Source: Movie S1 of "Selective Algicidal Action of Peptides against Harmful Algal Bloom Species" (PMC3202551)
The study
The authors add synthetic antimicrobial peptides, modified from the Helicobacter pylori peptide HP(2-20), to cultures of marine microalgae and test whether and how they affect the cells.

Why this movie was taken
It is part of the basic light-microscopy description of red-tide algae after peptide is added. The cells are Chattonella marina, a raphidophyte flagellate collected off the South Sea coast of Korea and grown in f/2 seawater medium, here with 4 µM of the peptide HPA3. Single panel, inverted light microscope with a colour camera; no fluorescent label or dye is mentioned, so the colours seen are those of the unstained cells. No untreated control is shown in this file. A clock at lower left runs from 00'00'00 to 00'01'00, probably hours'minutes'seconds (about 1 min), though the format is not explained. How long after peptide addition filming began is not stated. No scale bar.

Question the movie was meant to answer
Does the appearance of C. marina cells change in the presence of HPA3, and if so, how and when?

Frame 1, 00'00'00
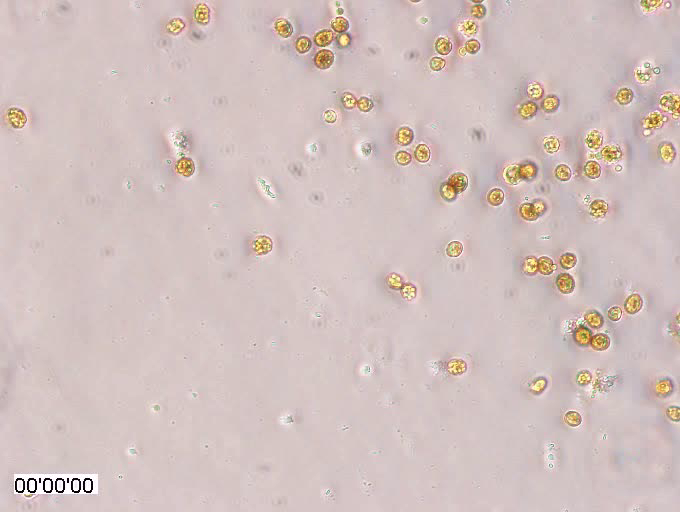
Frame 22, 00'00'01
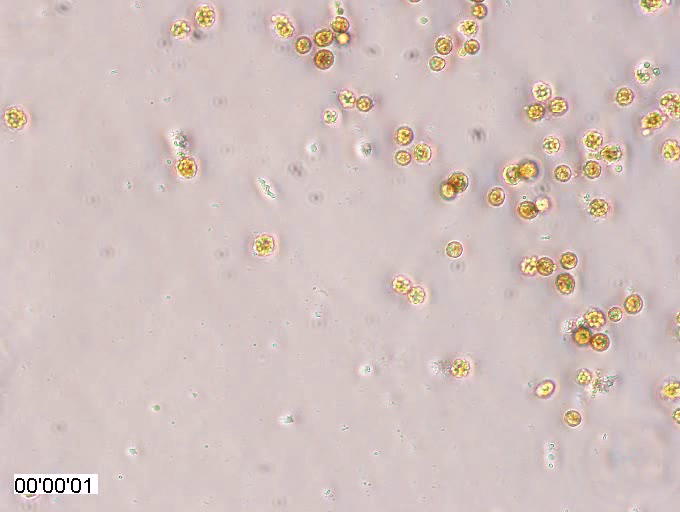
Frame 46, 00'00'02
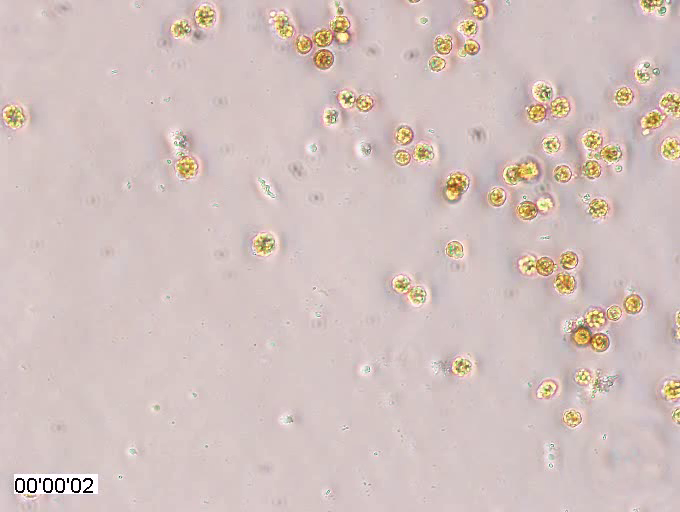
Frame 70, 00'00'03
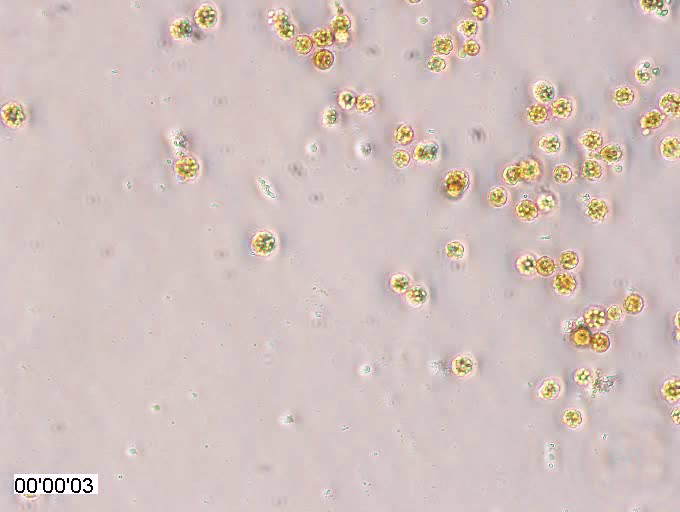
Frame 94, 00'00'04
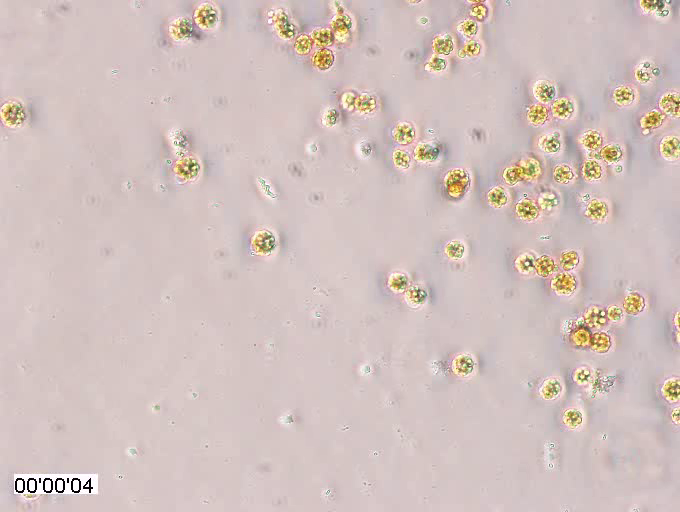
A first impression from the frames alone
Unwalled cells gain about 60% projected area in roughly 10 s without visibly bursting. Seen: the earlier notes' measurement puts total pigmented area at about 1.6 times the start, and no cell explodes. Established: a lipid bilayer tolerates only a few per cent of area strain before it ruptures. Inference: if these cells stay roughly spherical, they must draw on reserve membrane (folds left by earlier rounding, or fusing vacuoles and mucocysts), or the visible edge is a stretchable surface coat around an already torn membrane. The third option is that a softened cell flattens on the chamber floor at constant volume. These readings differ greatly in what HPA3 would be doing.

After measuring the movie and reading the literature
Peptide-treated algae swell fast, then partly deflate
In about ten seconds of filming, algal cells given a membrane-damaging peptide became clearly larger in outline without scattering their contents, and over the rest of the minute all eight cells followed shrank part of the way back, which fits water entering through leaky membranes, although true volume was never measured.

Three tests the mechanism needs cannot be run on this file: true volume, membrane integrity and an untreated control. My attempt to test flattening through pigment absorbance failed. In the only other movie the effect is absent (0 of 1).

The swelling is real in projection. Seven of seven isolated cells were larger at frame 94 than at frame 1, by 1.22-1.67 times (median 1.41), while debris sharpness was near steady. By frame 313 eight of eight had reached 1.75-2.51 times, and population yellow area 1.62 times, reproducing the first reader's figure. These later numbers are less clean. Cell-free patches show focus drifting from about frame 145 and then stepping at frames 181-205, so part of the gain after about 6 s is optical. Tracing was by hand and not blind, with about 8% error; the smallest early rise is marginal.

No traced cell scattered its chloroplasts. Even so, one of the eight grew a clear bleb, as did a cell in a touching pair. The first reader missed what follows: between frames 313 and 1435, at steady focus, eight of eight cells lost about 18-42% of their area, one of them marginally.

The best reading is ordinary: a pore-forming peptide makes the membrane leaky, water and salt enter, the cell swells, then leaks and sags. If the cells are spheres, the early gain alone is about 1.7 times in volume (inference). Near-round starting cells have little slack to unfold. Whether reserve membrane is added, or the visible edge is no longer an intact bilayer, is untested; later shrinkage hints at leakage only. Flattening is less likely, because outlines stay round and all eight shrink again, but it is not excluded.

In Movie S2, with the related peptide HPA3NT3, the single cell holds its area within 1% for 7 s and then bursts from one point. Peptide and apparent cell type both differ, so this is a contrast and not a control.

The paper says cells 'swelled' and cites Movie S1. Figure 1 shows stills at 2 min only, and no size, rate or shrinkage was found. The nearest other paper opened, PMC9748430, reports surfactin swelling and lysing H. akashiwo. What is left as new is the amount, the timing and the partial deflation in one movie.

A side remark, inferred only: these cells look more like the paper's H. akashiwo (Fig. 1B, Fig. S1A) than its C. marina, so the label may be wrong.

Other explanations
1. Flattening on the floor at constant volume (about 20%). For: only a projection is seen; the test (depth, or conserved pigment absorbance) could not be done, and my absorbance attempt failed. Against: outlines stay round, and 8 of 8 later shrink, which a spreading body is not expected to do.
2. Defocus and halo alone (about 5%). For: focus drifts from about frame 145 and steps at frames 181-205, so much of the extra gain to frame 313 may be optical. Against: 7 of 7 cells grew by frame 94, before this.
3. A swelling surface coat or discharged mucocysts as the sole cause (about 5%). For: pale zone and blebs. Against: the chloroplast cloud itself spreads.
4. Osmotic shock from the added solution, not the peptide. Not excluded, as there is no vehicle movie; dilutions were in f/2 medium.

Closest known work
Nearest: PMC3202551 (source, opened) states that cells swell and then lyse, citing Movie S1. Left as new: only the amount, the timing and the later partial shrinkage.
PMC9748430 (opened, passages): surfactin promotes H. akashiwo swelling and lysis, read as altered permeability. Same response in a raphidophyte; different agent, no seconds-scale measurement seen in the passages.
PMC8533342 (opened, passages): Chattonella strains average 55-87 µm long and 26-33 µm wide; used only for size.
PMC6943571 (opened, passages): questiomycins on Chattonella; no swelling measurement found.
Not opened, search openings only: PMC8778525 (alpha-hemolysin swells red cells before lysis), PMC13208999 (equinatoxin II about doubles nodal volume in nerve), PMC6024578 (pore toxins and colloid-osmotic lysis), PMC8371123 (plasma membrane reservoirs).

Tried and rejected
Circle fits by rim gradient locked onto chloroplasts, so their radii and pigment absorbance are invalid and the flattening test failed. Blue/red darkness masks merged with debris and shading; of these only the Movie S2 mask is used. Yellow hulls miss the shaded side and give a smaller gain. The gradient mask includes halo. My first claim that focus was steady to frame 163 was wrong: it used a region that includes part of a cell, and clean patches show drift from about frame 145.

